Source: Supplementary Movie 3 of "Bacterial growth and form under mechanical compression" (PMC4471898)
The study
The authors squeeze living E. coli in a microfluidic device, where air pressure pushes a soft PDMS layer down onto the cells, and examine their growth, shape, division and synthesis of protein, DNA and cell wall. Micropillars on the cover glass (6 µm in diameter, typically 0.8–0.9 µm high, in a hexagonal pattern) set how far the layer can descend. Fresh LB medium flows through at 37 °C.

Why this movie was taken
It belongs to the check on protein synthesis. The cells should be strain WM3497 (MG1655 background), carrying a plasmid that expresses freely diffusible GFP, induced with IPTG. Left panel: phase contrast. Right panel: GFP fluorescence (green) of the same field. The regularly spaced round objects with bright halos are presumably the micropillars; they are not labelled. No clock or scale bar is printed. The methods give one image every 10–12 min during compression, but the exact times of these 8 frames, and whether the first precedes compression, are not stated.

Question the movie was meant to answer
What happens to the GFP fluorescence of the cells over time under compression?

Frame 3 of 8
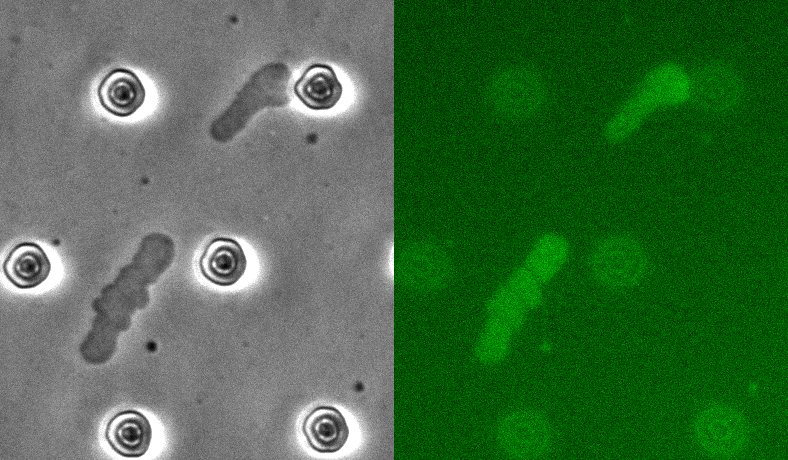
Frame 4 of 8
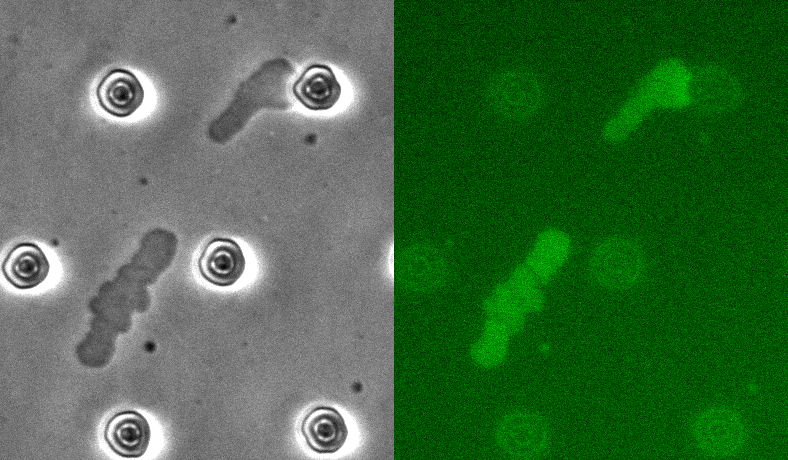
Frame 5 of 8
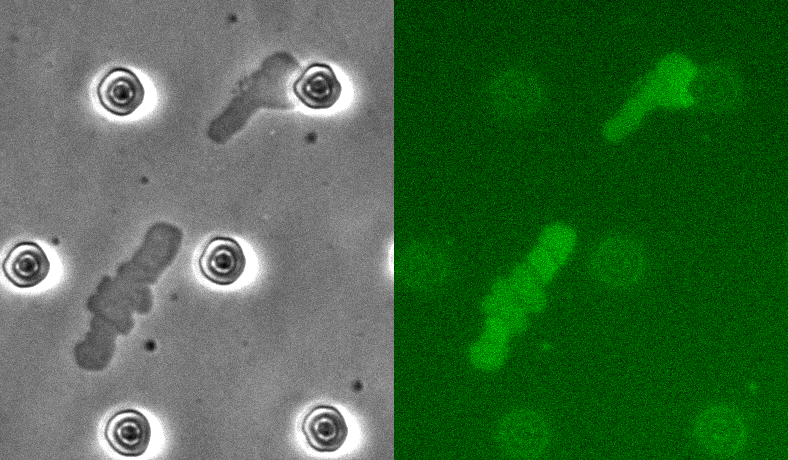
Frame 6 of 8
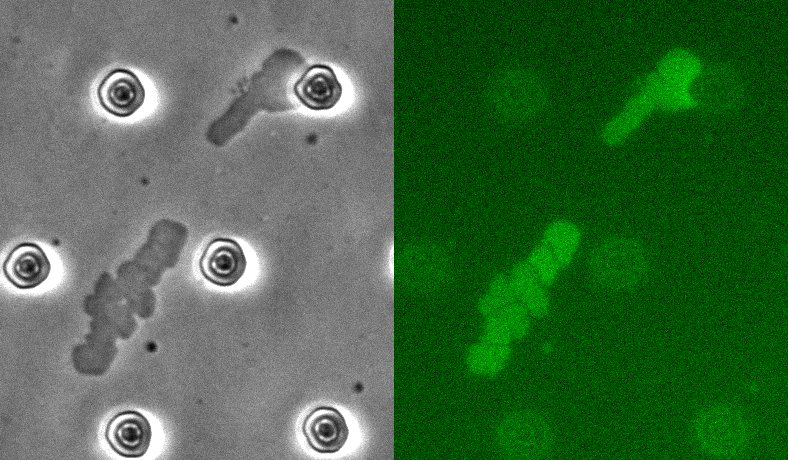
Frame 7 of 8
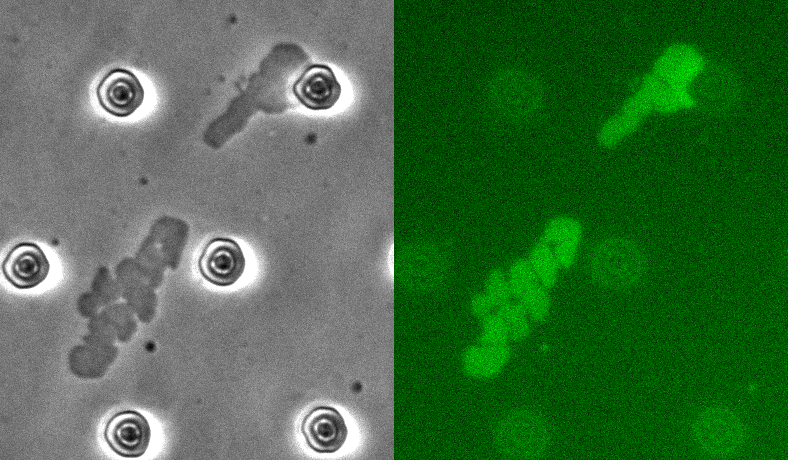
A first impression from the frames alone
One flattened cell is partitioned into many lobes, and GFP-poor boundaries precede open gaps. Seen: a single GFP dip sets off the upper end in frame 3. More creases follow in frames 4-6. By frames 7-8 they form a network of oblique dark lines between lobes lying partly side by side, and some open into gaps. Known: soluble GFP normally evens out within seconds in open cytoplasm, and flat or wide E. coli can still divide with disordered Min patterns. Inference: the compressed cell may keep septation competence and place many septa in two dimensions, with cytoplasm separating before the envelope splits. Folding of excess envelope is the main alternative. Completed division is not shown.

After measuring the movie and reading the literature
Squeezed bacteria divide into a two-dimensional patchwork
A flattened E. coli body becomes divided by thin dark lines into about nine lobes, some of which come apart; the source paper already shows, in similar cells, that this is cell division continuing under pressure.

What speaks against the finding comes first. Its timing claim, that GFP-poor lines precede gaps, holds for 4 of 10 gaps. When each final gap is tracked backwards, 4 of 10 cannot be tested because the track lies in bright halo from the start; of the 6 testable, 4 show a GFP dip above noise in the frame before opening and 2 do not. 'One cell' is also unproved: comparable bodies already carry complete cross-walls at 20 minutes in Figs S2 and 4A, and frame 1 is the 20-minute image of Fig. 2F. Notches and phase creases are visible before any GFP line. No test in this movie, whether FtsZ, wall stain, photobleaching or pressure release, can show that a line is a closed septum.

The partitioning itself is real in the lower object (1 of 1). GFP dips stay within noise in frames 1-2, pass the 99% noise level in frame 3 (18.7 against 15.9 grey levels) and reach 50 in frame 8. Dark valleys rise, unevenly, from about 1% to 12% of the interior; open gaps go from none to 1047 pixels. Area nearly triples and total GFP quadruples, so the body is growing. The second cell shows a clear line only in frame 8. Among other movies, 1 of 3 shows partition with gaps: both A22-treated discs of Movie 4. Movie 2 shows lobing alone and the three-minute Movie 1 neither.

The best explanation, about 90%, is ordinary division in an unusual shape: septa placed in two dimensions exclude GFP, and some later part. The support comes from sister cells, not from this one. Fig. 3A shows FtsZ-GFP bands and stained wall crossing a similar multi-lobed body; Fig. S2 shows compartments multiplying; Fig. S1D shows DNA in separate bodies; Fig. 3C shows a lobed body separating into growing cells after release. Folding without septa stays at about 7%. A chain already partly septated at the start is compatible with the main account and may explain the earliest lines.

This is not new. The authors write that cells 'formed new septa and were being separated into new cell compartments' and measure a mean division time of 29 minutes with and without compression. Männik and colleagues had earlier shown squeezed, irregular E. coli dividing, as summarised in PMC4601790; their papers could not be opened.

What remains is the order of GFP line and gap at 4 of 10 gaps in one object. A gap necessarily lacks GFP, and closure before separation is expected in normal division (established knowledge, not tested here), so the order is unsurprising. Whether compression lengthens that delay is untested.

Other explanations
Folding or partial constriction without septa: about 7%. For: lobed outlines and creases precede GFP dips, and 4 of 10 gaps may be notches growing inward. Against: stained cross-walls in like cells and real open gaps.
Chain already septated before frame 1: about 50% as a contribution, compatible with the main account. For: complete cross-walls at 20 min in Fig. S2 and ladder-like WGA rungs at 20 min in Fig. 4A; frame 1 is the 20-min image of Fig. 2F. Against as the whole story: lobes rise from 3-4 to about 9.
Lysis or blebbing (Fig. S7): under 2%; GFP rises throughout.
Nucleoid exclusion of GFP: about 1%; lines are narrow and meet outline notches.
Noise, focus or shading: under 1% for frames 5-8; the single frame-3 line is only modestly above noise (18.7 against 15.9).

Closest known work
Nearest: PMC4471898 (source; opened). Same device, same phenomenon, with FtsZ and wall markers this movie lacks. Left over: only the GFP-first order, 4 of 10 gaps.
PMC4601790 (opened in passages): models Min in flattened E. coli and describes Männik et al., in which squeezed irregular cells still divide into surprisingly equal volumes with irregular MinD patterns. Same: flat-cell division. Differs: channels, no GFP lines.
Not openable: Männik papers PMC3344990, PMC2729277. PMC4458516 seen as abstract only: wall synthesis and outer-membrane constriction are coordinated in normal division. Cytoplasm closing before separation in rods is, from memory, published, but my search did not return it.

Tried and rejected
A Hessian valley detector gave weak contrast before frame 7; replaced by axis profiles with a noise null. The phase-crease null failed through dust and halo. Upper-cell phase 'gap' counts were discarded for pillar halo. The first Movie 4 segmentation crashed and was redone. Per-lobe GFP differences (57 against 73 in frame 6) were not used as proof of isolation because cell height may vary. My first draft rated the observation fully confirmed and said the first gap is not at the first GFP boundary; after per-gap tracking I narrowed the first and withdrew the second.

